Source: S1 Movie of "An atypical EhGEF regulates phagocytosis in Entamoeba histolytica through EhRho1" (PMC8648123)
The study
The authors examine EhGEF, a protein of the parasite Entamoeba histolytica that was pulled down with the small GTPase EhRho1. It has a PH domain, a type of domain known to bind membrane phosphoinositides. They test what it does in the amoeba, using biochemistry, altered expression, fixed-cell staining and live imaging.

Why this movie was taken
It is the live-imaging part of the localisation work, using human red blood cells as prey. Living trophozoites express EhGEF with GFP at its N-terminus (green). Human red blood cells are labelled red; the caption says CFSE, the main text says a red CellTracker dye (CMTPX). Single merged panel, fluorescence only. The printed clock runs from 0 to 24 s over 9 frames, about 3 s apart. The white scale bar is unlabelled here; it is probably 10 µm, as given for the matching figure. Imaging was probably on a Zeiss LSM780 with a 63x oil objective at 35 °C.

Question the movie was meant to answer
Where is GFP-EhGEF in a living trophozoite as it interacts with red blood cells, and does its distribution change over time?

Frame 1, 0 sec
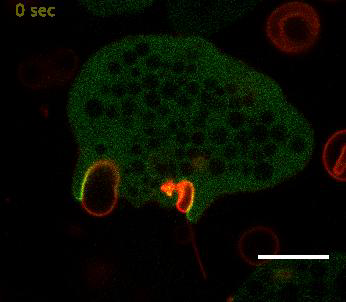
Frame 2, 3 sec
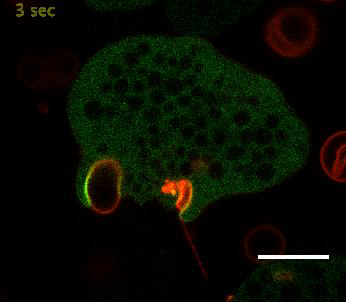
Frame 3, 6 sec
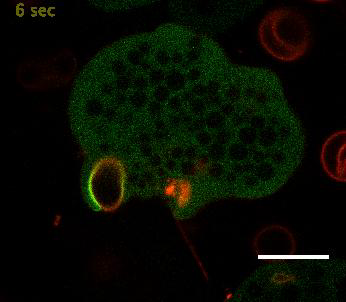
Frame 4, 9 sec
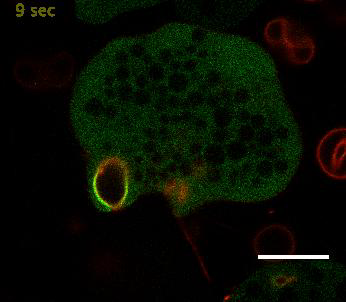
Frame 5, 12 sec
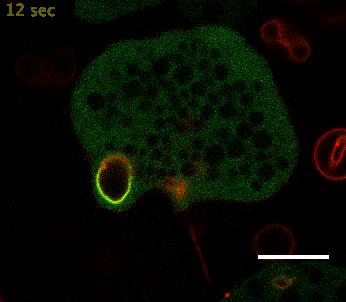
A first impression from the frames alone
GFP-EhGEF loads and unloads the cup as a travelling patch, with each stretch of membrane apparently having its own short residence time. Frames: EhGEF is on the outer arm at 0-3 s, rises on the opposite arm at 6-9 s, is continuous through the closure site at 12 s, and stays strongest there at 15-18 s. It is mostly gone by 24 s. The outer flank dims first and the closure site last, while the prey label on the same rim persists. Inference: release may be timed locally by membrane age, for example by phosphoinositide turnover, rather than triggered all at once by sealing. A single global off-switch would dim all parts together. This is one engulfment in one plane, with a late focal shift.

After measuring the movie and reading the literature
Engulfment protein loads in order, leaves less orderly
In one filmed meal, a signalling protein spread stretch by stretch along the amoeba's closing cup, and the oldest stretch began to dim first, but most stretches that could be timed lost half of it at about the same moment, which does not fit a fixed timer for each stretch.

An amoeba swallowing a red blood cell closes two arms around it. EhGEF, an activator of EhRho1 whose PH domain binds PtdIns(3,4,5)P3, marks the membrane of those arms. The first reader saw it load and leave in order and suggested that each stretch of membrane holds it for its own short time.

Two limits come first. The movie holds one usable engulfment in one plane, and no supplied movie has the 3D imaging, lipid sensor or PH mutant that the mechanism needs. Also, the other completed engulfment, in S2 Movie, only partly agrees with my reading.

In the main movie the loading order is clear (1 of 1). The signal relative to prey dye peaks at 3 s on the outer flank, 9 s on the opposite arm and 15 s at the closure site. The flank stays bright as the closure site fills, so this is a spreading band more than a travelling patch.

The unloading order is real but weaker. The outer flank reaches 80% of peak at about 11-14 s, the closure site at about 17-18 s. In the 8 of 18 sectors whose loading was seen, half-loss hardly depends on loading time: slope 0.03-0.08, where a fixed timer predicts 1. The 80% slope is 0.26-0.38, so early thinning does favour older membrane. A shared loss fits better than a single residence time, and a mixture fits slightly better than either. The prey dye does not fade, but the outlined area nearly halves and one side blurs, so section change may contribute.

In S2 one arm speaks against a shared loss: between 12 and 15 s it keeps 0.79 of its signal at the tip but 0.13 towards the base. The other arm loses signal almost evenly in that interval, then becomes graded. Both S2 and S3 show a signal-poor cup base before closure. Local base-first release is therefore plausible, and may depend on position rather than age. A fixed timer for each stretch is not supported.

The source paper already reports zipper-like loading, tip enrichment, loss soon after closure and phosphoinositide turnover as the proposed cause. Its live plots are single line profiles. The nearest paper describes EhAGCK2, a related PH-domain protein, leaving from the base of new phagosomes; EhPTEN1 lingers at the closing side.

What is left as new is small: the segment-by-segment timing of EhGEF in one event, with the shared late loss not firmly repeated in a second. The cause remains untested.

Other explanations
1. Fixed residence time for each stretch (first reader): about 7%. For: flank passes 80% first. Against: slope 0.03-0.08 at half-loss, not 1, and dwell about 10 s at the closure site against 13-18 s on most stretches loaded earlier. Caveat: 8 of 18 sectors testable in 1 event.
2. Local but position-dependent release (base before tip), rather than by time since loading: about 45% as the cause of the early gradient; compatible with the main account. For: S2 tip-weighted profile at 0-12 s and graded left arm at 12-18 s. Against: does not predict the near-shared S1 half-loss by itself.
3. Pure global off-switch: about 10%. For: S1 half-loss times. Against: flank dims before the closure site, S2 left arm is graded, and the mixed fit is better.
4. Focus or section change as a substantial part of the shared loss: about 25%. For: area nearly halves, right rim widens to 7.0 px. Against: red rim does not fade; lower rim stays sharp; EhGEF is near cytosol level on enclosed phagosomes in fixed cells.
5. Bleaching or bleed-through: under 3%. Cytosol does not fall; free red cells show about 0.15 green per red.
6. Overlapping or folded arms brightening the closure site: about 15% contributor. Red there rises 58 to 87, green 10 to 155.

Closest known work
Nearest: PMC5524646 (passages opened; its Supplementary Fig. 18 not seen). GFP-EhAGCK2, also a PH-domain PtdIns(3,4,5)P3 binder in E. histolytica, 'eventually started to dissociate from the base of the newly formed phagosomes' in an arrowed direction and is lost rapidly after closure. Same: directional base-first release. Differs: protein, dead CHO prey; no on/off timing in the passages read.
PMC9122207 (passages opened): GFP-EhPTEN1 at the leading edge, then the closing side just after closure, then lost. Same: last signal at closure site. Differs: protein and enzyme role.
PMC4634337 (passages opened): in macrophages, actin and active Rac/Cdc42 leave the cup base of large beads while pseudopods advance. Same: base-first switching off. Differs: cell, molecules, minutes not seconds.
PMC7614961: abstract only, related PIP3 cups in Dictyostelium.
Left as new: only the per-segment timing of EhGEF in one event.

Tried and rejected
Single shared residence time: poorer fit than a global-off model with the same number of parameters. Pure global off-switch: also not adequate, given early flank dimming and the S2 left arm. Rim measured as peak and three band widths, leave-one-sector-out, and ten background/bleed settings; the 80% slope is clearly above zero in all and reaches 0.70 in one leave-one-out of the peak measure, which goes against a purely shared loss. Flank half-loss depends on background (raw 21-22.5 s, corrected 17-19.6 s) and is not relied on. Bleaching, saturation, repeated frames: not found. My first report called the late loss common with 75% confidence; the S2 check lowered that.

